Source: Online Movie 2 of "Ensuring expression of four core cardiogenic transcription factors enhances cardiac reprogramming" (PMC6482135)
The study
The authors use retroviruses to make mouse embryonic fibroblasts express combinations of the heart transcription factors Gata4 (G), Hand2 (H), Mef2c (M) and Tbx5 (T), and compare the heart muscle features of the resulting cells.

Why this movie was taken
It is one of four calcium-imaging movies, two with GMT and two with GHMT; this one is a GMT culture. The fibroblasts come from αMHC-Cre: Rosa26-GCaMP3 mice: activation of the heart-specific αMHC promoter switches on the calcium reporter GCaMP3 (green, brighter when calcium rises). For this assay GMT was delivered as two vectors, M-T-mCherry plus G-tagBFP; only a green channel is seen here. Live cells were filmed two to three weeks after transduction, with no stimulus described. Calcium activity was scored in 20X epifluorescence fields; the movie's own magnification is not stated. Single panel, 30 frames; frame interval and scale are not given.

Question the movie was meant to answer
Does green calcium-reporter signal change over time in any of these cells, and if so, in which cells and with what pattern?

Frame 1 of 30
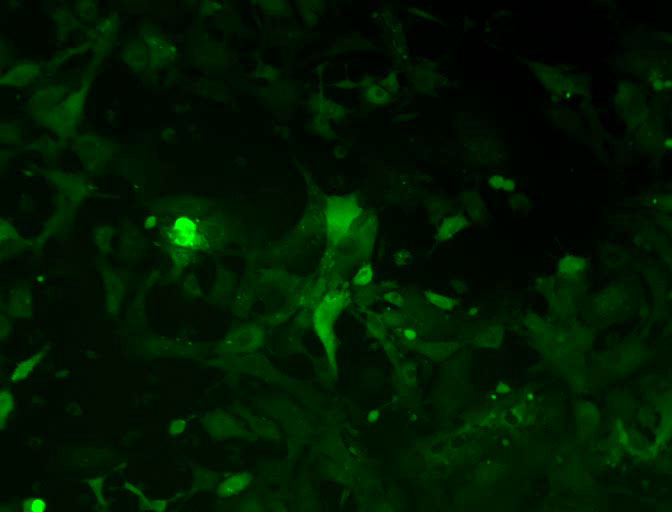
These fibroblasts are being pushed toward a heart muscle fate by Gata4, Mef2c and Tbx5, and the culture reports on itself in two steps. When a cell activates the αMHC promoter, Cre rearranges the Rosa26 locus and GCaMP3 stays on from then on, so a cell carrying the reporter has fired a cardiac promoter at some point but need not be a working myocyte. GCaMP3 then brightens when cytosolic calcium rises. In mature cardiomyocytes, depolarization opens L-type channels, the entering calcium triggers ryanodine receptor release, and SERCA and Na/Ca exchange clear it, giving brief, repeated, cell-wide transients. The movie asks whether any reprogrammed cells cycle calcium this way without stimulation.

At this moment many cells fluoresce, so αMHC activation may be widespread, but they are very uneven: most are dim, broad and fibroblast-like, and the faintest could be showing autofluorescence rather than reporter. Several have a darker oval where GCaMP3 is probably excluded from the nucleus. A broad cell and a tapered one near the centre are brighter, and a few compact, rounded bodies are brightest, possibly stressed or dying cells. One frame cannot separate high calcium from more reporter or a thicker cell; only change within the same cell over time can show calcium activity.

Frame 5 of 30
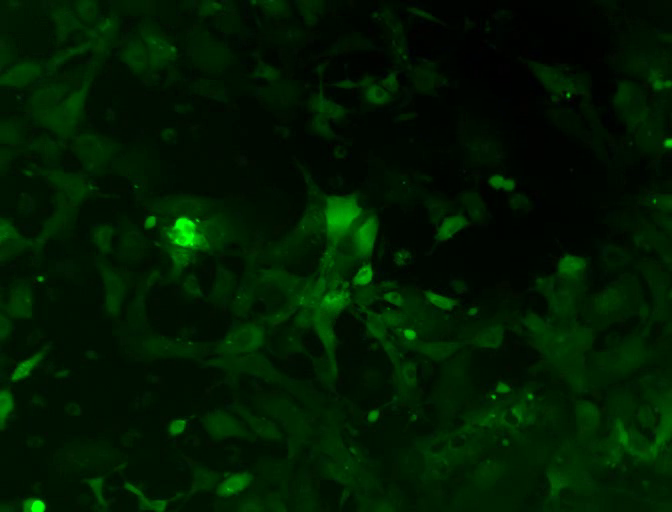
The tapered cell near the centre is cycling calcium spontaneously. Its GCaMP3 signal falls by about 40% after the first frame, returns along the whole cell body at frame 3, and is back at its low level by frame 4, where it stays at frame 5. Its outline does not move, and the whole field dims by only about 8% at frame 2, so neither movement nor a lamp fluctuation explains this; its earlier brightness was partly a calcium peak. Rise and fall each take one sample, so kinetics are not resolved. Release followed by pumping fits, but a cardiac mechanism is only inferred: IP3-driven oscillations could look similar.

Just above, the flank of the broad cell (or a cell overlapping it) brightens after the first frame and stays up with some flicker, high again at frame 5 while the tapered cell is low, so the two are not visibly synchronized. A rounded cell in the brightest cluster dims and recovers fully at frame 4, so it may not be simply inert, dying material. At frame 5 a cell beyond the vacuolated cells starts to brighten at its lower end, possibly calcium beginning to spread. Most other fluorescent cells stay nearly constant.

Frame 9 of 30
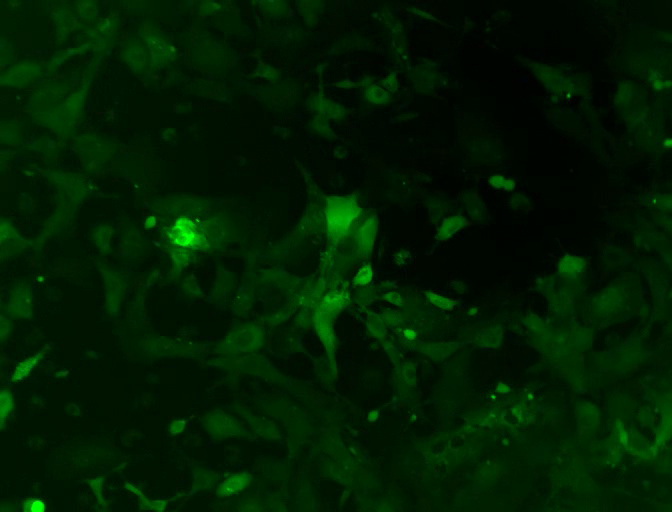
The tapered cell keeps cycling calcium: its GCaMP3 signal climbs from dim through frame 6 to a peak at frame 7, collapses by frame 8 and is rising again at frame 9, along the whole cell body with no change in outline. Repeated filling and clearing within one cell fits spontaneous store release followed by pumping. This transient rises over two samples and falls in one, while the previous one rose and fell in single samples, so the sampling is probably too coarse to give true kinetics or rate.

The cell beyond the vacuolated cells completes a transient. The brightening that began at its lower end fills the body at frame 6, roughly trebling its starting signal, is still high at frame 7 and is back near baseline by frame 8. It overlaps the tapered cell's transient but peaks a frame earlier and stays dim when that cell rises again at frame 9, so the two are not locked together. A separate patch at the near end of the vacuolated cells flashes at frame 6 and is fading at frame 7.

The broad cell is not wholly steady. At frames 8 and 9 its bright zone reaches further down beside its dark oval while its flank dims slightly; local calcium or a small change of shape could do this. Most other fluorescent cells hold steady, so activity remains confined to a few individuals.

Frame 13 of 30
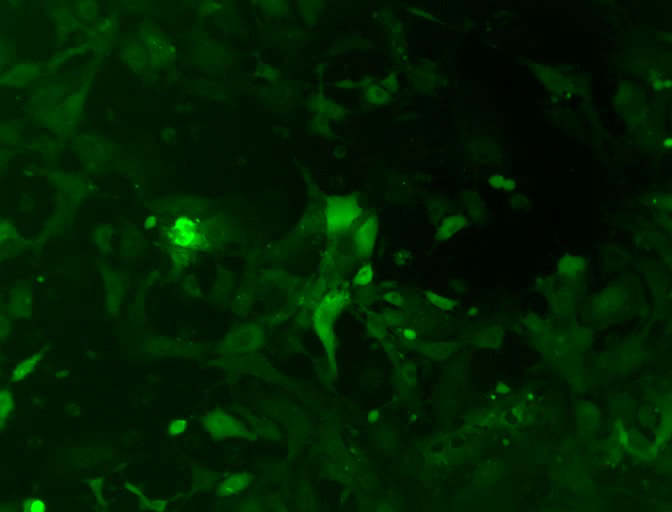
The tapered cell keeps releasing and clearing calcium without any stimulus. The rise under way at frame 9 peaks at frame 10, falls at frame 11 while the broad cell stays bright, then is high again at frames 12 and 13. Visible highs now fall near frames 3, 7, 10 and 12-13, so the spacing is uneven. The oscillator may be irregular, or sparse sampling may be catching a faster, steadier rhythm at different phases; the frames cannot separate these.

A wedge-shaped cell below and to the left of the tapered cell joins in. Its GCaMP3 signal rises at frame 10, dips at frame 11, rises again at frame 12 and peaks at frame 13 throughout its body, while the flat cell beside it stays dim. Up to its peak it is high and low in the same frames as the tapered cell, which could mean weak coupling or chance. A compact cell just next to the wedge, on the side away from the tapered cell, also climbs through frame 12 to a peak at frame 13, so these close neighbours may share a signal.

The patch at the end of the vacuolated cells flashes again at frames 11 and 12, and the rounded cell in the brightest cluster rises at frame 13. The cell that fired at frames 5-7 stays quiet. Activity still involves only a few cells.

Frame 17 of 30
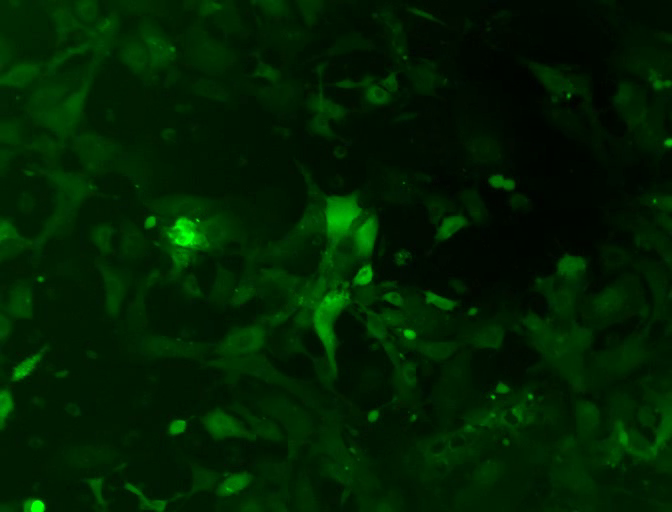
The tapered cell completes another spontaneous calcium cycle. Its GCaMP3 signal drops at frame 14, rebounds along the whole cell body to a peak at frame 15, then falls only partway through frames 16 and 17. The partial decline could mean slower clearance, renewed release before the cytosol empties, or samples landing at different phases of a faster rhythm. The cell shows no visible shortening at the peak, so calcium cycling here comes without visible contraction.

The wedge-shaped cell clears only part of the calcium it raised at frame 13: it falls through frame 15, while the tapered cell peaks, then edges up again, staying above its starting level. The two are therefore not locked together, though their earlier shared rises leave weak coupling possible. The rounded cell in the brightest cluster is high at frames 14 and 16 and low at frames 15 and 17, another repeating calcium-like signal.

A small, faint cell to the left of the tapered cell draws in its lower margin and brightens at frames 16 and 17, so gathering of its cytoplasm is as likely as a calcium rise. The bright zone of the broad cell widens and its flank brightens at frame 17, cause unknown. Most other fluorescent cells stay steady.

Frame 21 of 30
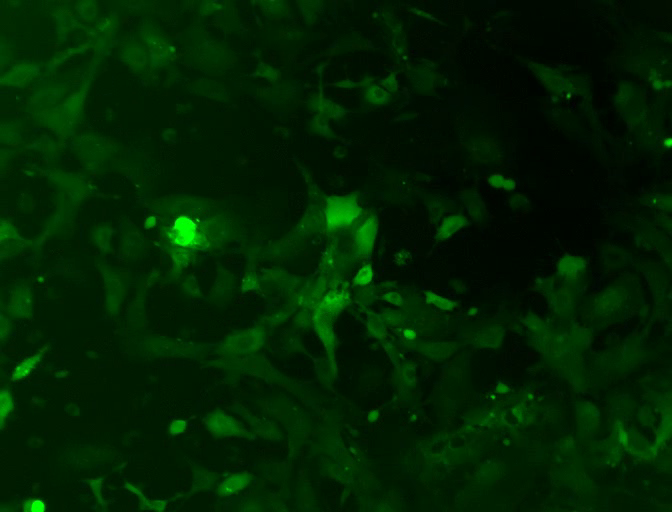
The tapered cell goes through another spontaneous calcium cycle. Its GCaMP3 signal stays fairly high at frame 18, drops at frame 19, peaks along the whole cell body at frame 20 and falls again by frame 21. One-sample swings like these mean its true rate may be faster than the movie resolves.

The patch at the end of the vacuolated cells, active at frames 6 and 11-12, gives its strongest flash at frame 19, when the signal also fills a broad area next to it, and is back to baseline at frame 20. It is not the cell that fired at frames 5-7, which lies further off and stays quiet. It fires while the tapered cell is low, which favours independent oscillators. A rounded cell in the brightest cluster also alternates: high at frame 18, low at 19, then high at 20 and 21, so it probably still regulates calcium.

The small cell left of the tapered cell keeps drawing in: by frame 21 its area has shrunk by about a quarter as it moves toward the strip of cell above it and brightens. Retraction concentrating its reporter explains much of this, so a calcium rise is not certain. In the broad cell, the bright zone draws back from the dark oval at frame 19 and stays back, more like a change of shape than a transient.

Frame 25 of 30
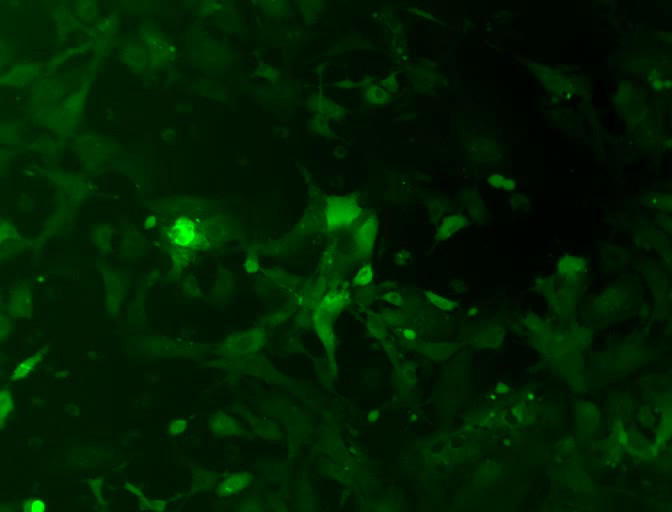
The tapered cell now alternates on every sample: its GCaMP3 signal is high along the whole body at frames 22 and 24 and low at frames 23 and 25, continuing the peak and fall at frames 20 and 21. Calcium release and clearance look more regular than before, but a faster rhythm sampled sparsely could produce the same alternation, so its true rate remains unknown.

In the brightest cluster, the rounded cell drops at frame 22, stays low through frame 24 and is partly bright again at frame 25, so it has paused rather than stopped. The wedge-shaped cell dims by frame 25 while its outline narrows.

The small cell left of the tapered cell rounds up and moves further away from its old position, and a thin beaded strand is visible behind it by frame 24, probably a retraction fibre. Its total signal barely changes while its area shrinks, which favours retraction concentrating its reporter over a calcium transient. Such movement in a few frames also hints at long sampling intervals. The broad cell and its flank show no large change.

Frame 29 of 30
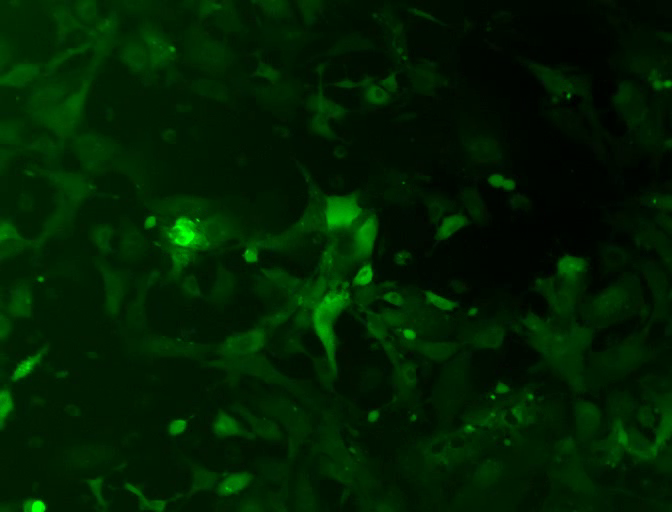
The tapered cell keeps cycling calcium, but its one-sample alternation breaks. GCaMP3 is only slightly raised at frame 26, peaks along the whole body at frame 27, falls at frame 28 and partly recovers at frame 29. Either the oscillator is irregular, or a faster rhythm is drifting against the sampling.

The wedge-shaped cell becomes active again, high at frame 27, lower at 28 and slightly up at 29, in step with the tapered cell. The compact cell beside it rises at frame 27 too, but stays up at 28. Another shared high keeps weak coupling open, though few events remain and no intermediate cell visibly carries a signal. The wedge also narrows, so concentrated reporter may contribute, but its total signal rises by about half at frame 27 and falls back at 28, which favours calcium.

The patch at the end of the vacuolated cells flashes at frames 27 and 28, starting with the tapered cell's peak and spreading outward while that cell falls, so it is not locked to it. The rounded cell in the brightest cluster peaks once more at frame 26.

The strand behind the small rounded cell fades away, supporting retraction. Most other fluorescent cells remain steady.

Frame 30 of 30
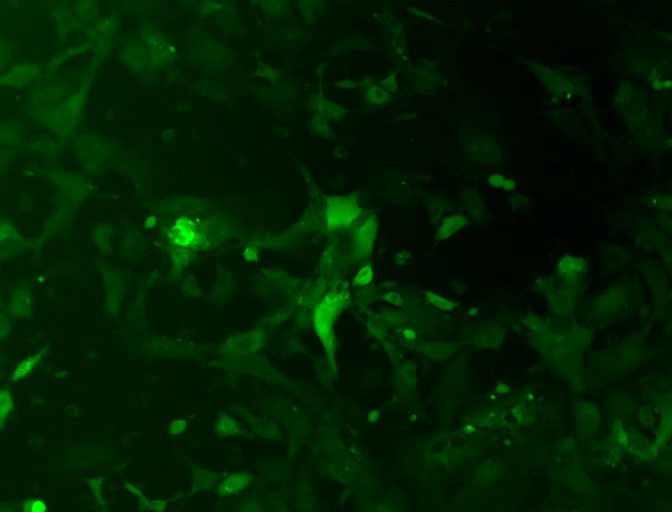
The tapered cell ends the movie with its cytosolic calcium rising again: GCaMP3, partly recovered at frame 29, brightens further along the whole cell body, with no visible shortening. The wedge-shaped cell and its compact neighbour fall slightly instead, so coupling to the tapered cell remains unproven. A compact spot among the vacuolated cells, already up at frame 29, is brighter still. The broad cell and most other fluorescent cells stay steady.

Over the whole movie, the tapered cell is the clearest sustained spontaneous oscillator. A rounded cell in the brightest cluster also rises and falls repeatedly, though it saturates the image and its health is uncertain. The wedge-shaped cell and the patch by the vacuolated cells fire occasionally, and the cell beyond them fires once. Many cells fluoresce, but few visibly cycle calcium, consistent with partial reprogramming if the dim ones carry reporter; in earlier GMT work on cardiac fibroblasts too, only a fraction of αMHC reporter-positive cells showed spontaneous calcium activity [PMC3935923]. Repeated whole-cell transients fit a cardiac-like release and clearance cycle, but without a known frame interval, electrical recording or drug test, IP3-driven oscillation remains possible, and slow or very brief activity elsewhere could be missed.

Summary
Gata4, Mef2c and Tbx5 push fibroblasts toward a heart muscle fate. Activation of αMHC turns on Cre, which permanently switches on GCaMP3, so reporter presence records promoter history while rapid brightness changes within a cell report calcium. Fluorescent cells are widespread from frame 1, though the dimmest may be autofluorescent, and most stay steady. The tapered central cell repeatedly raises and clears calcium along its whole body, with highs near frames 1, 3, 7, 10, 12-13, 15, 20, 22, 24, 27 and 30, and no visible shortening. The rounded cell in the brightest cluster is high at frames 1, 4-5, 13-14, 16, 18, 20-21 and 26. The wedge-shaped cell below the tapered one rises at frames 10, 12-13 and 27, with a compact neighbour rising in frames 13 and 27. A patch at the end of the vacuolated cells flashes at frames 6, 11-12, 19 and 27-28; a separate cell beyond them fires once, at frames 5-7. Release and reuptake through stores probably drive the tapered cell's cycles, but the calcium source is untested.

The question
Yes: GCaMP3 signal changes over time, in a small minority of cells. The tapered cell oscillates repeatedly but with uneven visible spacing, falling to lows such as frames 2, 4-5, 8, 11, 14, 19, 21, 23, 25 and 28. The rounded cluster cell also repeats, on its own timing and with pauses; its peaks saturate the image, so their size is unknown. The wedge-shaped cell and the patch by the vacuolated cells fire occasionally, without consistent synchrony, and one cell fires once. The movie answers clearly that activity occurs and where it is strongest, but only partly answers its pattern. The frame interval is unknown, coarse sampling probably hides true rate and kinetics, and nothing here proves a cardiac mechanism. In other work, beating reprogrammed fibroblasts slowed their calcium transients when L-type channels were blocked [PMC4579788]; that test is missing here.

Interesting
First, the tapered and wedge-shaped cells share highs at frames 10, 12-13 and 27 and lows at 11 and 28, but part at frames 15, 16 and 30. The wedge follows its compact neighbour more closely. This could be weak local coupling or chance; my confidence in coupling is low. Faster imaging, dye transfer and gap-junction block could test it.

Second, the broad cell's flank, or an overlapping cell, brightens after frame 1 and stays up with flicker through frame 30, while its main bright zone extends at frames 8-9 and 17 and draws back for good at frame 19. Sustained or local calcium could contribute, as could overlap or shape change. I am sure of the brightness changes, not their cause. A calcium-insensitive co-reporter and removal of external calcium would help.

Third, the small cell left of the tapered cell begins to draw in at frames 16-17, roughly halves its area by frame 24 and moves away, trailing a strand that fades by frame 28. Its later brightening mostly reflects compaction. Fibroblast-like motility may therefore persist in a reporter-positive cell. Retraction is likely; its link to incomplete reprogramming is a guess. Tracking followed by sarcomere and fibroblast-marker staining of the same cells could test it.

